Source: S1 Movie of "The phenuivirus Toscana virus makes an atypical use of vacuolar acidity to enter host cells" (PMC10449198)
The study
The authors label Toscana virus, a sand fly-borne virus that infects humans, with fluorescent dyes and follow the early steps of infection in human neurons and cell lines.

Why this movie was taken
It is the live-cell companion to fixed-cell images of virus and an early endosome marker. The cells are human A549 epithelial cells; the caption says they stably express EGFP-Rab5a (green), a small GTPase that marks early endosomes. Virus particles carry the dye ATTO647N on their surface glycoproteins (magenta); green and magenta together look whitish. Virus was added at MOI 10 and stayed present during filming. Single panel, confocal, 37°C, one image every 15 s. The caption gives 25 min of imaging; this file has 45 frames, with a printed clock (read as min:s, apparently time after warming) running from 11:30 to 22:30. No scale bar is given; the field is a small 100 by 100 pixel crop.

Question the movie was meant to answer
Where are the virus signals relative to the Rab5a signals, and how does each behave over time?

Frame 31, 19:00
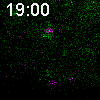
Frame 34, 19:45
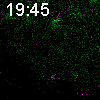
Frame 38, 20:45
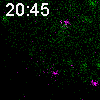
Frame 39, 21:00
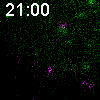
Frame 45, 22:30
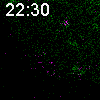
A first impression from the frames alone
Virus keeps its signal while Rab5a around it falls almost to the cytoplasmic level. Seen: after about nine minutes of shared movement, Rab5a on the pair fell from about 20:00. It rebounded partly at 21:00, then stayed near the haze from 21:30 to 22:30. Virus stayed compact and bright until about 22:15, and other Rab5a patches remained visible. Established: Rab5 leaves maturing endosomes as Rab7 arrives, and a related phlebovirus fuses in late endosomes. Inference: the virus compartment is probably converting. The partial rebound and slow, uneven decline suggest it may not be a single clean switch. Fission or tilting of the endosome remain possible.

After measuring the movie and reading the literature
One virus outlasts the early-endosome marker around it
In one human cell, a single Toscana virus spot that had travelled for nearly nine minutes with an early-endosome marker kept its own signal for the last two minutes while most of the marker around it was lost, which fits a virus leaving early endosomes but does not prove it.

What could not be tested comes first. Rab7a was not imaged in this movie, there is only one focal plane, and there is only one virus-Rab5a pair. So whether this endosome converted, and whether the event repeats, are both open.

A virus swallowed by a cell first sits in early endosomes, marked by Rab5, and later in late endosomes, marked by Rab7. Here one virus spot travels with Rab5a from 11:45. Until 20:15 the Rab5a on it averages 91 counts above the haze. From 20:30 to 22:30 it averages 28, and 9 of 9 frames lie below anything in the three minutes before. The virus signal is the same in both periods (25.7 and 26.6). The cell's diffuse Rab5a hardly dims and other Rab5a patches stay bright, so bleaching is not the cause. Of 31 other clear virus detections, 1 carries much green, so the dye does not bleed into the green channel to any extent that matters.

The first reader's account needs three changes. The clear fall starts at 20:30, not 20:00. The partial recovery at 21:00 is within counting error. The end level is marginally above or within the haze, depending on where the measuring circle is centred. A steady decline describes the last six minutes better than a single step.

At 20:30 to 21:00 the remaining Rab5a sits to one side of the virus, which suggested separation. A direct test weakens this: p=0.03 on frames chosen after looking, 0.12 with the next frame added, and 3 of 35 earlier frames show the same offset without loss. A virus-free patch of similar size at 21:15 lies 25 pixels away with no connecting frame, so I do not claim it was shed.

The likeliest meaning, inferred only, is ordinary endosome maturation (about 65%), more probably by gradual release than by splitting. The main rival, about 25%, is that the Rab5a membrane left the focal plane while the virus stayed. Steady virus brightness argues against it, and in the second movie a comparable loss of Rab7a did come with a dimmer virus, but it cannot be excluded.

The paper uses the movie only for shared movement. Its fixed-cell counts show Rab5a overlap falling and Rab7a overlap rising (Fig 3), and its model draws the same route (Fig 10). Dengue virus was already tracked live through both modes of Rab5 loss, with Rab7 alongside. What remains is one incomplete live example in one Toscana virus pair: real, and of modest interest.

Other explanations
1. The Rab5a membrane tilts or leaves the focal plane while the virus stays in it: about 25%. For: single plane; the virus often sits at the edge of the Rab5a patch; fixed z-series in Figs 3A and 4A show marker and virus differing by slice. Against: virus brightness steady over nine frames; the f16 and f23 dips came with weaker virus and recovered in 1-2 frames, and the S2 loss came with a weaker virus.
2. Splitting with the virus-free patch at f40 (y52, x59; 67 counts, no red) as the shed part: within the 25% above, itself perhaps 7%. For: similar amount; patches nearby at f41-43. Against: 25 px away after one 15 s step, no linking frames, green still near the virus at f39-40.
3. Photobleaching: under 5%.
4. Identity swap with another virus: about 5%. No second deep virus seen, but steps reach 17 px per 15 s.
5. Printed clock hiding signal: under 3%. Clock area masked; loss persists at f39-45 with the measuring circle clear of it.

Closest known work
Nearest: PMC2592694 (opened): dengue virus tracked live with Rab5 and Rab7. Same: virus keeps its signal while Rab5 leaves its endosome, about 70% by gradual release, the rest by the virus domain pinching off. Differs: another virus, Rab7 imaged, 51 tracks. Left as new here: only that one Toscana virus pair shows the Rab5a half live. It also cites Rink et al. and Vonderheit et al. (Semliki Forest virus) for the two modes; I did not open those.
PMC4065388 (opened): avian retrovirus with Rab5 and Rab7; virus endosomes did not lose Rab5 while tracked, with one exception.
PMC10449198 (source; passages and Figs 2, 3, 4, 10, S2 seen): same virus and marker, population overlap only.
PMC8635980 (not opened; abstract opening seen): live endosome-maturation assay, no virus in the part seen.

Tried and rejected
Global bleaching, bleed-through, clock overlap and red clipping were checked and do not explain the loss. A clean step at f37 was not favoured over a steady decline. The 21:00 rebound is within error. A clear spatial separation at f37-40 did not hold up (p=0.12). Phase correlation for drift returned zero everywhere and is uninformative on this noise; the dark area outside the cell grew from 1345 (f2) to 3885 px (f42), so some apparent inward travel may be the cell edge withdrawing. The exponential-times-step fit broke at an upward jump (f16) and was discarded.

